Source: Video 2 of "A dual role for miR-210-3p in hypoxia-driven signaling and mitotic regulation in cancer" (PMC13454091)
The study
The authors compare miR-210-3p with messenger RNA levels across many solid tumours, then transfect cultured cancer cells with a miR-210-3p mimic or a non-targeting control microRNA and examine hypoxia signalling, mitotic gene expression, proliferation and cell division.

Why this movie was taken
It is part of the live-imaging comparison of mimic-transfected and control MCF7 human breast cancer cells. Single panel, label-free phase contrast in greyscale, with no fluorescent marker; a cropped field with black side borders. Cells were kept on a heated, humidified, CO2-supplied stage. The methods give one image every 5 min for up to 17 h; the file has 205 frames and no printed clock. Scale bar 20 µm.

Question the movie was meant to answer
Do the cells in this field divide during the recording, and if so, how does division proceed and how long does it take?

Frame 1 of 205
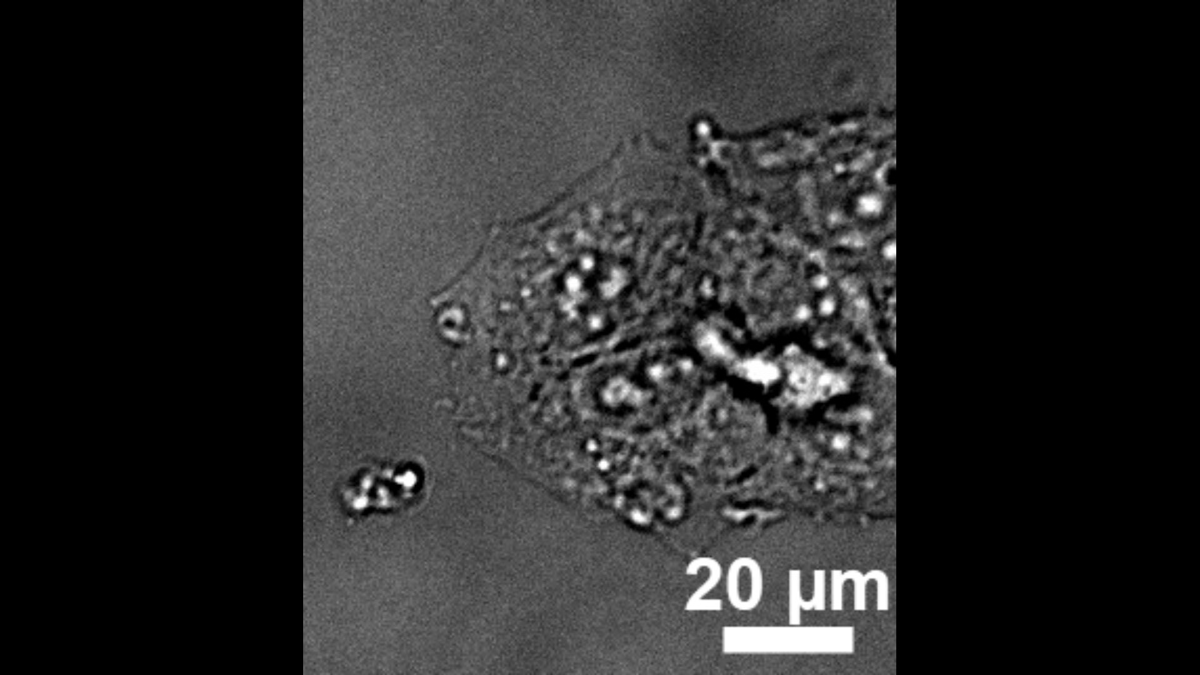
MCF7 cells are breast carcinoma cells of epithelial type that hold together in flat islands, and here we look at the edge of one. The marginal cells spread over the substrate with thin lamellae toward the cell-free area and press against neighbours on their other side. With no label, contrast comes from differences in thickness and refractive index, so granules and vesicles stand out while chromosomes and spindle can be read only indirectly.

To divide, such a cell normally dismantles much of its adhesion, stiffens its actomyosin cortex and swells into a sphere, giving the spindle room. It then aligns its chromosomes, separates them, cleaves and respreads. In other work miR-210-3p is induced by hypoxia through HIF; the experiment asks whether raising it alters mitosis, though whether these cells received mimic or control is uncertain.

At the start the cells look like they are in interphase: they are broadly spread, with granular cytoplasm, smooth, faint areas that are probably nuclei, and no clear mitotic sphere or metaphase plate. The very bright, irregular strip between cells is probably a thick or raised junctional region, or trapped cell remnants; it is too angular to call mitotic. The granular body outside the island is probably a dead-cell fragment.

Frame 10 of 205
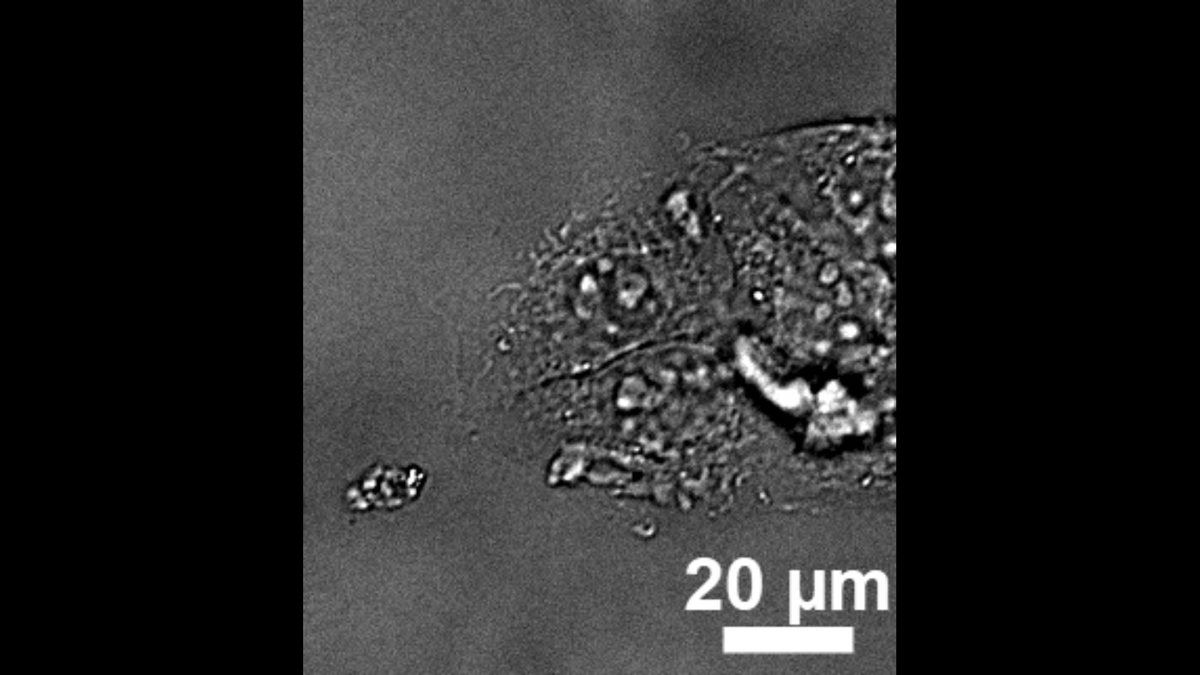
The marginal cells are remodelling their attachments while staying in interphase. Over about 45 min, if frames are 5 min apart, the smooth, taut edges and pointed corner facing the free area gave way to a ragged, ruffled margin drawn back toward the cell bodies. The lower cell threw its edge into thick, mobile folds. Probably some adhesions released and actomyosin pulled the lamella in, while Arp2/3-driven actin raised ruffles; a faint thin fringe suggests that some spreading continues.

Between the two leading cells the boundary is now one continuous line, so they keep contact as their free edges shift, though sharper focus helps. The upper cell shows a clear oval nucleus holding dense bodies, probably nucleoli, which normally disassemble before metaphase: evidence against mitosis here.

The bright strip changed shape repeatedly and moved deeper into the island, favouring raised, living cell edges over inert remnants. A round body that briefly appeared was probably a floating cell, not mitotic rounding.

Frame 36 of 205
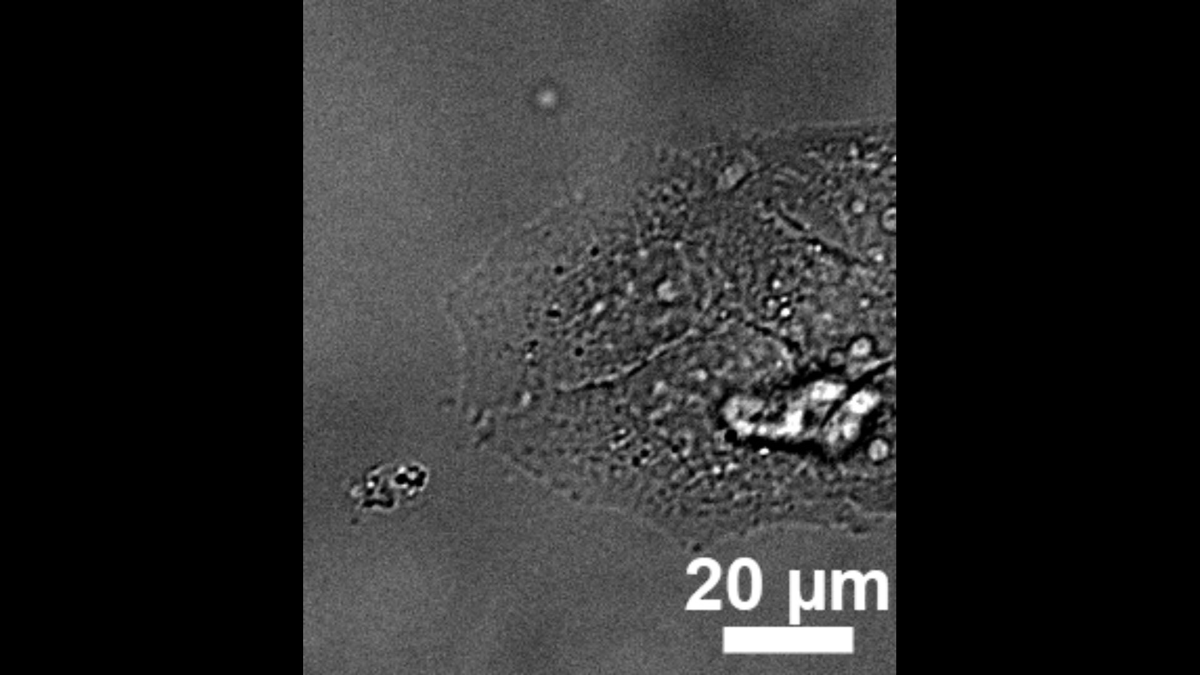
The marginal cells have respread, moving further from mitotic rounding. The lower cell's thick folds flattened within about 45 min, and a broad, organelle-poor lamella now fronts both leading cells, ending in a thin, fairly smooth edge. Most of the gain came early; for the remaining 80 min or so the edge largely held its place. Probably Arp2/3-driven actin pushed the membrane out and new integrin adhesions held it, so protrusion and retraction came into balance. The faint fringe noted earlier was the start of this recovery, making the retraction a passing phase of edge cycling.

The leading cells keep their shared boundary throughout, and the upper nucleus still appears to contain a nucleolus-like body, consistent with interphase.

The bright strip became a broader, lobed body and its tip left the boundary, which now runs beside it. That weakens the junctional-ridge reading: it is more likely thick cell material lying on or wedged among neighbours, living or dying, though its identity is unresolved.

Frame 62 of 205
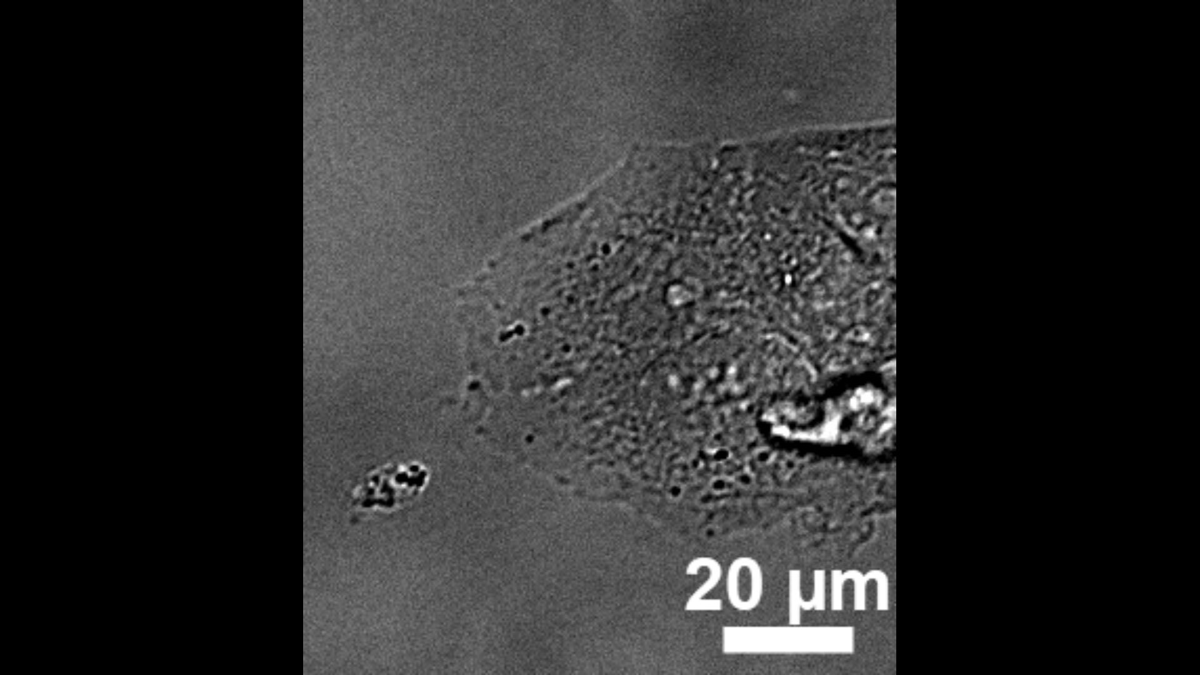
The leading cells are still in interphase, about 5 h into the recording if frames are 5 min apart. The upper cell keeps a nucleolus-like body throughout, and neither cell rounds up. Nucleoli normally dissolve as a cell enters mitosis, so this argues against entry here.

The upper cell has instead put its free edge under tension. Its upper margin stayed irregular and ruffled for most of the interval, then within the last 45 min became smooth, with straight stretches meeting at a corner. Probably ruffling subsided and actomyosin cables pulled the membrane taut between adhesions. The lower cell keeps ruffling along part of its edge, so each margin cycles on its own schedule.

The shared boundary broke up, reappeared, then faded to a faint arc. The cells may have flattened or overlapped there, but a focus shift could do the same, so lost contact is not shown.

The bright body drew deeper into the island early on, slid partly back, then withdrew again, so it is probably being pushed about by its neighbours.

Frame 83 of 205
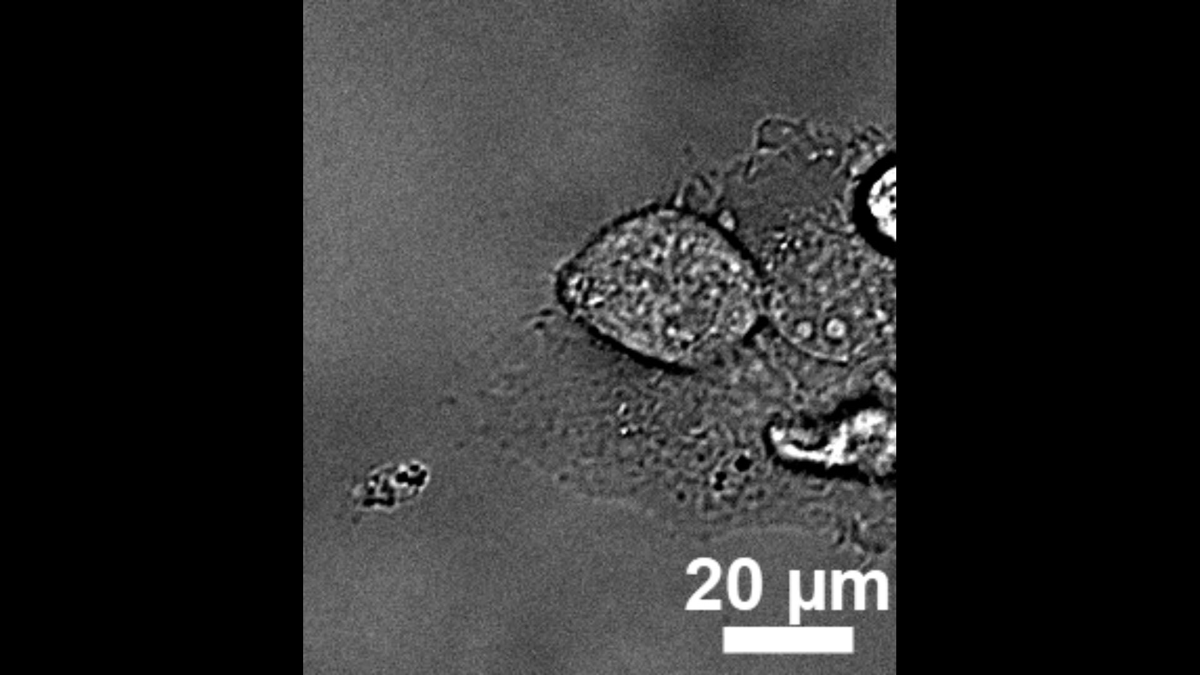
The upper leading cell is almost certainly entering mitosis, ending the interphase it had kept until now. Its nucleolus-like body was compact at first, became irregular after about 35 min and was gone by about 60 min into this interval, at 5 min per frame. The neighbour behind it still shows two crisp nucleoli, so defocus alone is a poor explanation. Probably CDK1 shut down ribosomal transcription and dissolved the nucleolus.

Rounding followed at once. The broad lamella withdrew within about 15 min and left a comb of retraction fibres at its outer corner, which bundled into a tether and were largely drawn in. The cell has been a thick, sharply edged lemon for the last 30 min and is about 32 µm long. Probably integrin adhesions were released while RhoA-driven myosin tension and osmotic pressure rounded the cortex. The absence of widespread blebbing argues against apoptosis, but no metaphase plate is clear yet.

A second cell, spread along the island's upper edge, rounded at almost the same time. Its flat margin broke into retraction fibres and it became a bright, smooth body within about 15 min. It therefore came from the island and was not floating; mitotic entry is likely, though it is only partly in view. The lower cell stays flat.

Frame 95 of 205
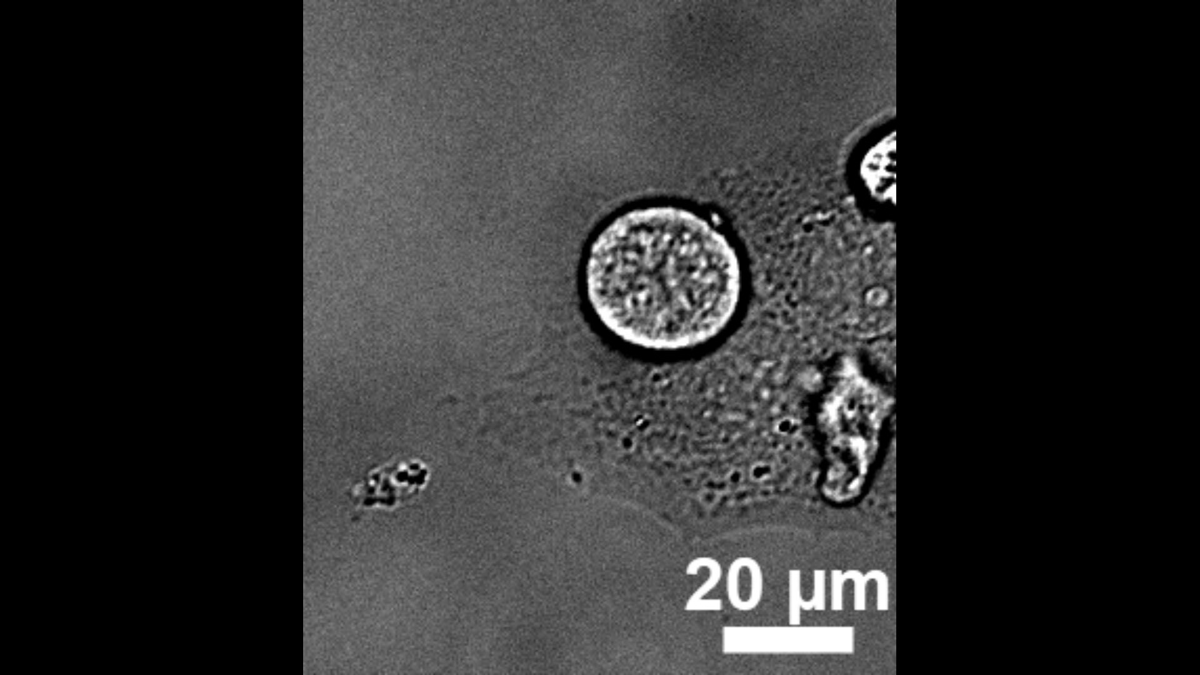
The upper leading cell has finished mitotic rounding and is now probably in prometaphase or early metaphase. Its tapered outer end, the last sign of anchorage noted before, was drawn in over about 30 min (at 5 min per frame). By about 40 min the cell was a near-sphere roughly 22–24 µm across, and it has held that shape since. Probably adhesions were largely dismantled while RhoA-driven cortical myosin balanced raised internal pressure, giving the spindle a deep, stiff chamber. The smooth outline and lack of blebbing support mitosis over apoptosis.

Inside, granules shift but no lasting band marks a metaphase plate, and there is no elongation or furrow. Chromosomes may still be aligning, with the checkpoint holding back anaphase, or the plate may lie flat to the view.

The neighbours stay spread; the one behind calmed its ruffling upper edge. The bright irregular body swung upright within about 20 min, probably moved by surrounding cells. The second rounded cell at the island's upper edge has not divided in the part that is visible, about 95 min after it rounded.

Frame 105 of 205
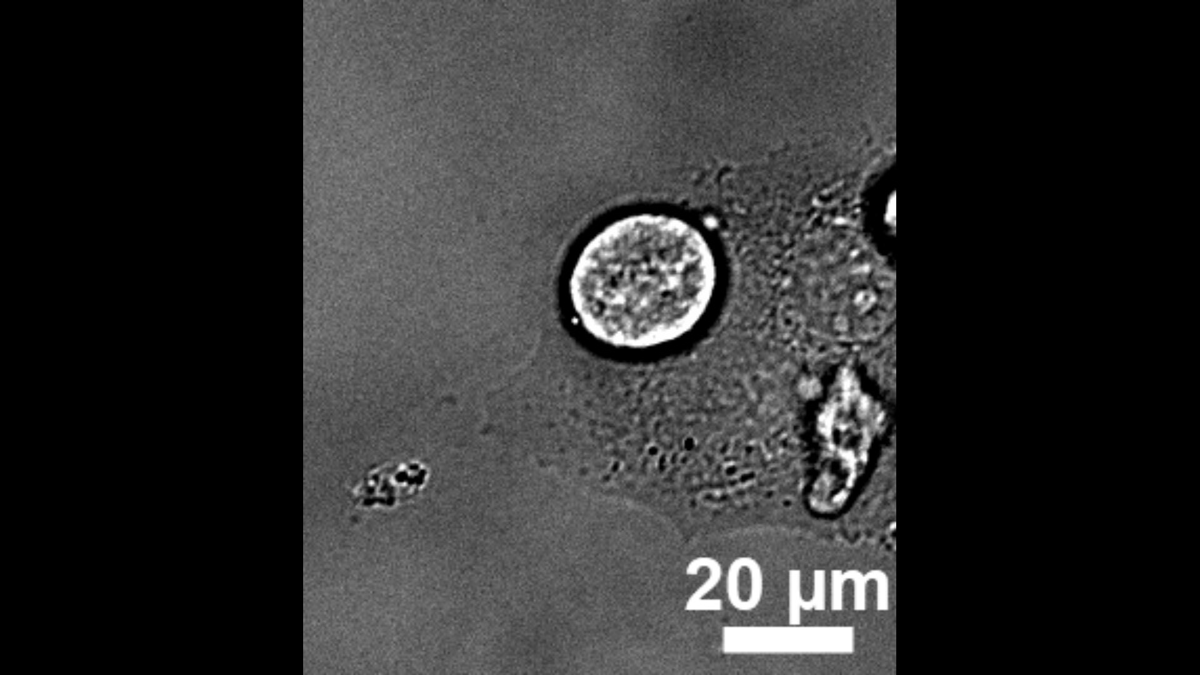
The rounded cell is still held before anaphase, probably passing from prometaphase toward metaphase, about 50 min on at 5 min per frame. For most of that time its granules stayed evenly scattered. In the last 15–20 min they began to gather along one diameter, leaving smoother zones on either side, as organelles do around a spindle whose plate is forming edge-on. The outline shrank from about 23 to 22 µm and became slightly oval, about 23 by 21 µm, with its long axis along that same diameter. There is no furrow, so this is not anaphase. Roughly 70 min as a sphere, and over two hours since the nucleolus vanished, is long for a routine mitosis, but with treatment unknown this cannot be blamed on miR-210-3p.

One knob, about 2 µm wide, persists on the cortex beside the neighbour, and a tiny dot appeared at the opposite side of the cell in the last 25 min. Both are probably small blebs or remnants of attachment; without spreading blebs, apoptosis is not favoured.

The neighbour behind shows a clearer nucleus with nucleoli, so it remains in interphase. The second rounded cell slid along it without visible division, suggesting loose attachment.

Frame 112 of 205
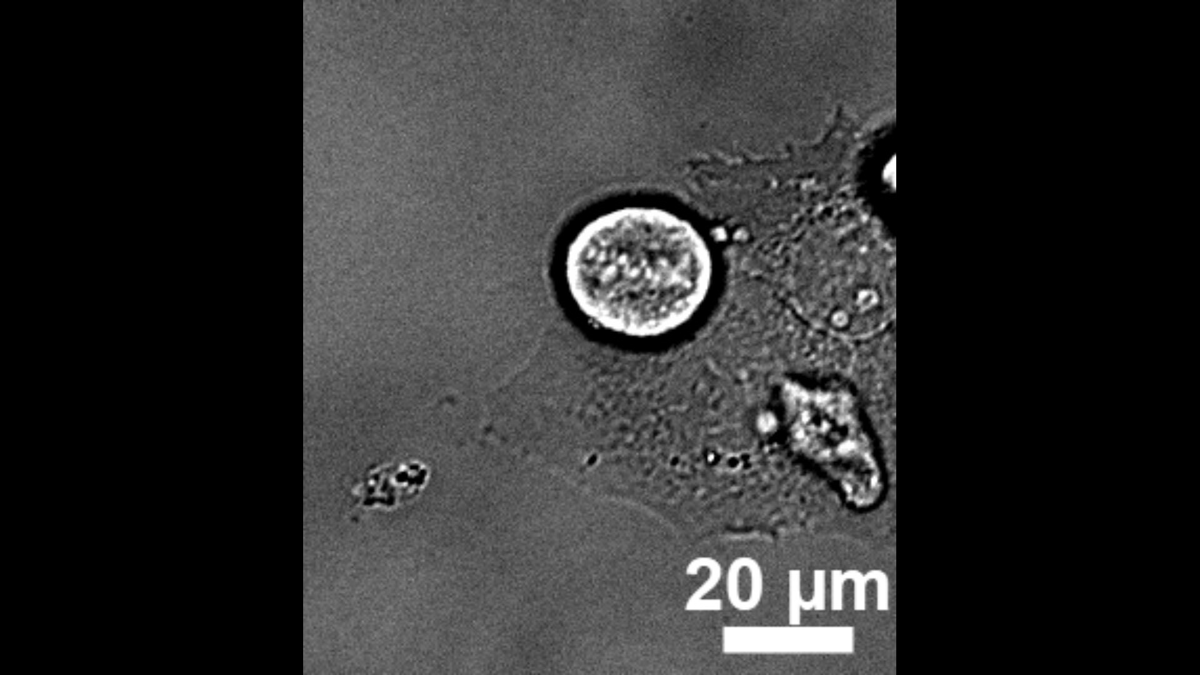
The rounded cell has probably reached metaphase but has not entered anaphase, about 105 min after becoming a sphere at 5 min per frame. A sharp streak crossed its full width for about two frames, and a looser band of granules then held that position to the end of the interval, with smoother zones on both sides. The cell stayed slightly oval, about 23 by 20 µm, with its long axis along the band, and both turned together by some 20°. A plate seen edge-on, with organelles packed around it and the spindle excluding them to either side, explains this best, though chromosomes are unlabelled. Cortical dynein pulling on astral microtubules probably turns the spindle. No furrow or polar elongation follows, so the spindle checkpoint, or a later step that triggers anaphase, probably remains unsatisfied; the cause of the delay is unknown.

The single knob beside the neighbour became two beads, the outer one standing clear of the cortex. They are probably membrane beads on a retraction fibre or shed vesicles; blebbing has not spread, so apoptosis is still not favoured.

The neighbour keeps two sharp nucleoli, so it remains in interphase, while its upper margin resumes ruffling and pushes out spiky protrusions.

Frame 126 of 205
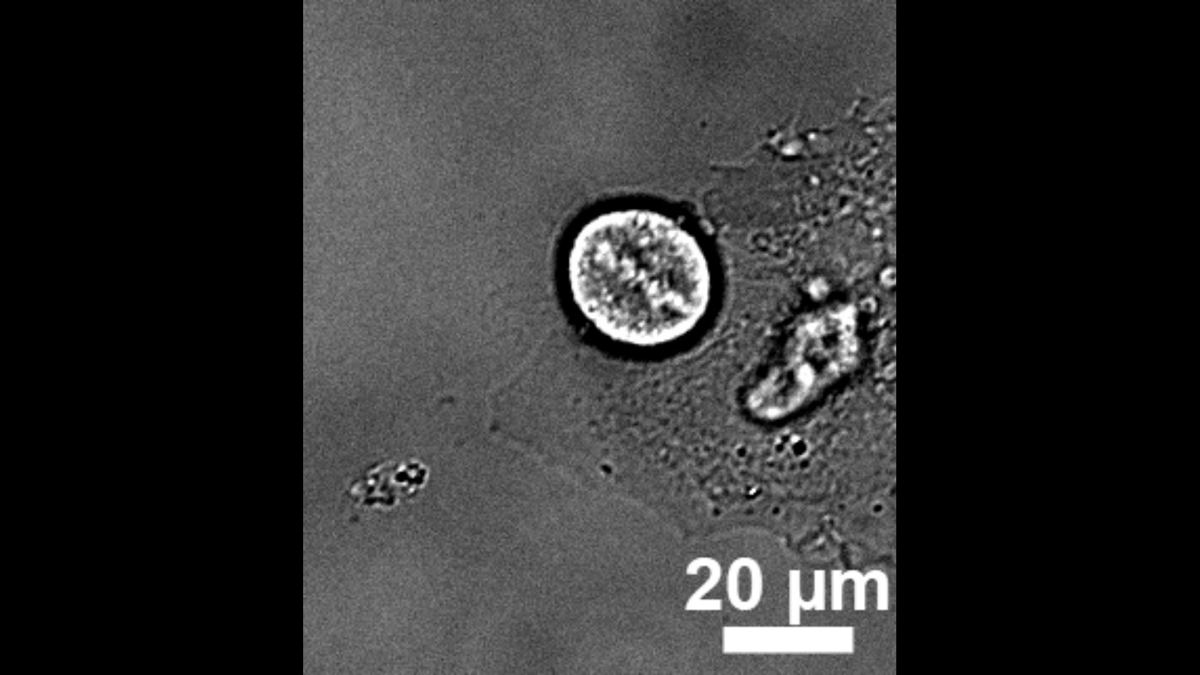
The rounded cell is still held before anaphase, probably in metaphase with a turning spindle, nearly three hours after becoming a sphere at 5 min per frame. Its equatorial band of granules loosened over the first 40 min as the outline evened out. By about 50 min both had sharpened again, now on a diagonal: the band and the long axis of the cell, about 23 by 20 µm, had turned together by roughly 35°. The joint turn, with smoother zones kept beside the band, favours one rotating plate and spindle over chance gatherings of vesicles. Cortical dynein on astral microtubules is the probable motor. No furrow or polar elongation appears, so anaphase is still blocked; an unsatisfied checkpoint would explain this, but its cause is not shown.

The two beads beside the neighbour shrank to faint specks within about 35 min. A lobed ruffle on the neighbour's edge swelled against the rounded cell for 15–20 min and then collapsed, without deforming it lastingly. Blebbing has not spread, so apoptosis remains unsupported. The irregular body pivoted toward the rounded cell, mostly in the last 35 min, probably carried by moving neighbours. The second rounded cell left view without visible division.

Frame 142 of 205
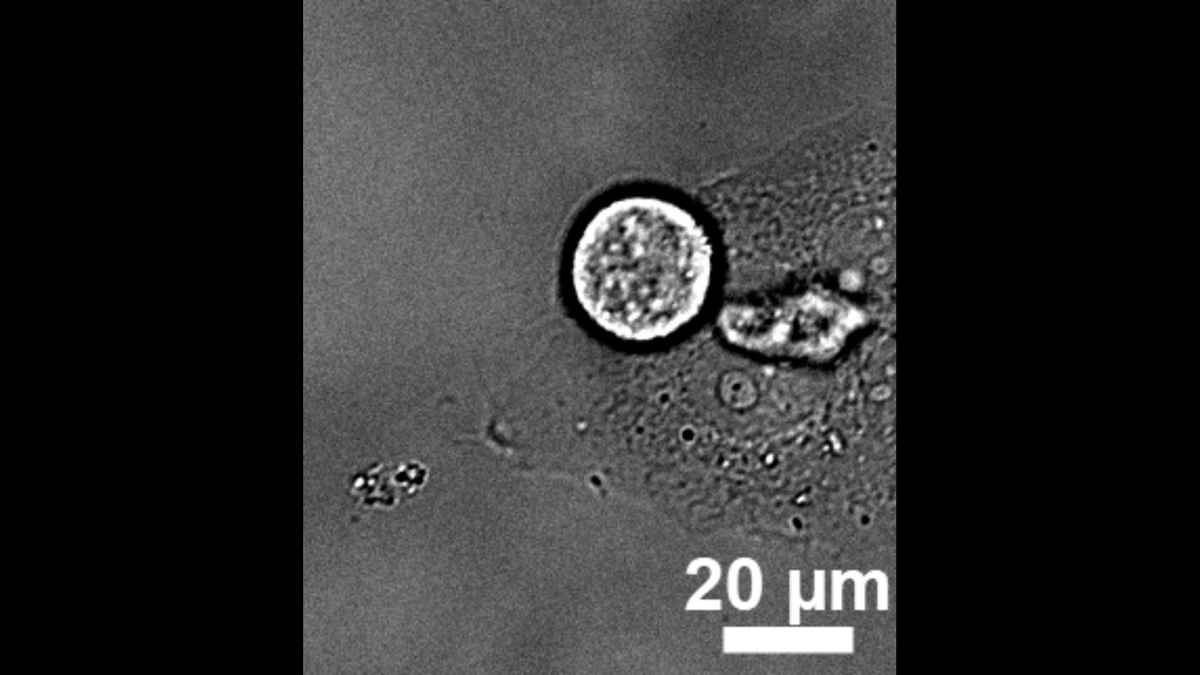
The rounded cell is still held before anaphase, a little over four hours after becoming a sphere at 5 min per frame, but its probable metaphase plate has now broken up or tilted from view. The diagonal band lasted about 30 min, turned to nearly upright by about 40 min, and had dispersed by about 60 min. Since it first formed, some two and a half hours earlier, it had turned through roughly a right angle. The band weakened just before a small focus shift, so defocus may add to the loss but did not begin it. In HeLa cells kept from anaphase, chromosomes scatter from a finished plate 44–360 min after the nuclear envelope breaks down, as sister cohesion fails (PMC3149067). That could be happening here, about five hours after the nucleolus vanished, but a tilted plate would look similar. The cell stays about 22 µm across, with no furrow, and a late oval shape evened out again.

A bead reappeared repeatedly on the cortex beside the neighbour. Blebbing still has not spread, giving no sign of apoptosis.

The irregular body swung its tip against the rounded cell within about 40 min, then levelled out, without visibly deforming it. The neighbour behind cycled through ruffles to a smoother, taut margin, while the lower cell raised a small fold at its outer corner; both stay spread.

